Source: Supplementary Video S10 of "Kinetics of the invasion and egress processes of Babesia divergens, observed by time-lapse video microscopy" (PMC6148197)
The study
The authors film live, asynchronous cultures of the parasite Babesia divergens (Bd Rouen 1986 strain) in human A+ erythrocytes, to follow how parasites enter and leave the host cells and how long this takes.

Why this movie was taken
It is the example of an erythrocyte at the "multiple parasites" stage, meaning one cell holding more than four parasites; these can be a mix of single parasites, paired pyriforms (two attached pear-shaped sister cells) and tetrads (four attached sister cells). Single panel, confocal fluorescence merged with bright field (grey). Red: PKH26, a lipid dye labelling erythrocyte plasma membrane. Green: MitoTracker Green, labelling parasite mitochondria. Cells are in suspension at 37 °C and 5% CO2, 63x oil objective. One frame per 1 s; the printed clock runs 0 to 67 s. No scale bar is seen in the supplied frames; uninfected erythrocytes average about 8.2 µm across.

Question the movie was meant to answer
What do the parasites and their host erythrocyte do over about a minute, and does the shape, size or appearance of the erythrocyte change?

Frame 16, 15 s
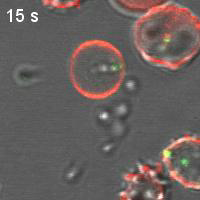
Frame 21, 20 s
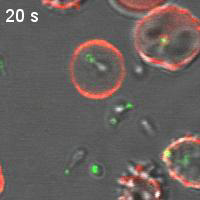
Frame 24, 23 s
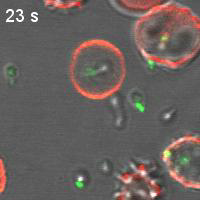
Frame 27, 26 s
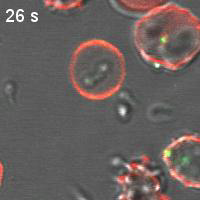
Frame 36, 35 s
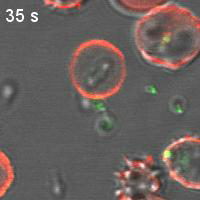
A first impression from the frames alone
The trapped parasite turns about one fixed end, first by about half a turn or more in one sense, then pauses. Seen: from about 15 to 24 s the MitoTracker-positive end sweeps from one side of the ghost, past the top and round to the other side, always in the same sense (anticlockwise as displayed). The unlabelled refractile end stays within a small fraction of a ghost radius of one off-centre spot. The sweep then mostly stalls for over 20 s and resumes near 53-57 s, when it also reverses. The refractile end keeps nearly the same position until about 55 s and is clearly displaced by 65 s. Inference: a free body in an emptied ghost should drift as well as turn, so the fixed end may be stuck to the membrane above or below the section. The turning resembles the pivoting or twirling of other attached apicomplexan zoites. The parasite could be trying to exit through the membrane facing the coverslip, or be held there. The notes describe the pivot but do not propose an out-of-plane anchor or note the one-way phase.

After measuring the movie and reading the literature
Parasite left in emptied cell pivots, one end pinned
In one movie, a Babesia parasite left inside a red cell its siblings had just escaped from stayed pinned at one end for about 47 seconds while its free end swung about 225 degrees one way in 10 seconds and then irregularly; what held it and whether it powered the swing were not tested.

What is untested comes first: there is no z-stack and no inhibitor, so what holds this parasite and what turns it are inferences from one occupant in one ghost.

After most parasites escape, one remains in the pale, round host ghost. The first reader's description holds up. From about 15 s its refractile end stops travelling and stays within roughly a tenth of a micrometre of one spot for 47 s, apart from a brief jump at 29 s, while the mitochondrion-bearing end swings widely. From 15 to 25 s the free end turns about 225 degrees anticlockwise, every measured step in the same sense, though the smallest are within error. It then hovers around one direction for 26 s, swings again near 52-62 s with reversals, and the pinned end shifts by 4-7 pixels at 64-67 s. The ghost is stationary, so drift or whole-cell rotation does not explain this.

The apparent length also collapses from about 20 to 7-10 pixels while green brightens several-fold. The free end tips through the optical section and at times passes to the other side of the pinned spot. This is a three-dimensional pivot; the 'pause' is mainly a pause in the plane.

Being trapped need not pin a parasite: both retained parasites tracked elsewhere, one in S3 and one in S12, roam. The pivot appears in 0 of 5 other movies opened. The pinned spot lies well inside the red outline, so roof or floor contact is the likeliest hold; wedging is not excluded, and exit towards the coverslip is untested.

Evidence that the swing is powered is moderate and limited to the first 10 s. Allowing for any 10 s window, a passive hinge gives such a sweep with P 0.0005-0.017, and shuffling the observed steps gives 0.011. Against it, the 34 later steps average zero with no persistence, much as a passive hinge would, and a contact that tightened after 25 s, or flow from the emptying cell, could produce the two phases.

The authors call the occupant a paired pyriform. Its end spacing looks closer to single merozoites, but projection makes this unsafe.

The paper reports retention and contact from within, not this pivot, and did not clearly discern twirling in free merozoites. Nearest is Toxoplasma, which twirls and pendulum-glides on a substrate; B. bovis rolls while gliding but was not seen to twirl. What is left as new is one pinned pivot inside an emptied erythrocyte: a possible new case of a known kind. Fast z-stacks and an actin inhibitor would decide it.

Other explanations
1. Passive thermal pivoting about a held end, with contact changing over time, about 0.22. For: after 25 s steps average zero with no persistence, and the expected hinge step of 17-21 degrees is close to the measured SD of 16.8 after the sweep. Against: the sweep itself (P 0.0005-0.017) if the hinge is constant.
2. Passive swing driven by flow as lysate and siblings leave, about 0.12. For: the sweep starts just after a sibling leaves on the left (13-15 s). Against: it lasts to 25 s, and large swings return at 52-62 s. Flow was not measured.
3. Wedged by a low or crumpled ghost rather than attached, about 0.12. For: no z information. Against: 2 of 2 tracked retained parasites elsewhere roam, but those ghosts may be taller.
4. Drift, whole-ghost rotation or tracking artefact, about 0.04. Against: steady ghost centre; a membrane-stuck spot 1 um off centre would orbit by up to 16 px if the ghost turned half a turn. It moved 1-2 px during the sweep.
IDENTITY: the legend says a paired pyriform remains; the first reader says one parasite. End spacing is about 20-21 px (maximum 23). By eye, free single forms are about 18-29 px and the pair outside about 27-32 px (rough). Unsettled; a single merozoite is slightly favoured. If it is a pair, one sister is held and the other swings.

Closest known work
NEAREST: PMC11631758 (opened, passages): Toxoplasma twirls upright with its posterior end on the substrate and shows patch/pendulum gliding, one cell switching modes within minutes. Same: end-held rotation, changing mode. Differs: another genus, outside host cells, on a substrate.
PMC3323635 (opened, passages): B. bovis merozoites glide, rolling counterclockwise about the long axis; twirling and circular gliding not seen. Same: one-sense rotation in Babesia. Differs: a long-axis roll while travelling outside cells.
PMC6148197 (opened; source): same movie; reports retention and contact from within, not the pivot.
PMC7565898 (opened, passages): B. divergens cycle at 5 min intervals; too slow for this, no pivot in passages read.
PMC5612957 (search opening only): Plasmodium merozoites trapped in erythrocytes by heparin; pivoting not mentioned in the part seen.
LEFT AS NEW: one B. divergens occupant pivoting about a pinned end inside an emptied erythrocyte.

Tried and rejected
Ghost drift or rotation (rejected). A free passive rod (rejected for the pinned end). A general habit of retained parasites (not found). A strict two-dimensional pivot with a quiet pause (rejected). Sustained directional motion after the sweep (not found: mean step 0.1 degrees, lag-1 -0.14). My first P values used a window chosen after seeing the data; the scanned values in a check replace them and are weaker. Tracking limits: S12 lost the parasite in several frames near the crop edge; S3 includes some low-contrast rim picks, so its median step is quoted rather than its rms (8.9 px).

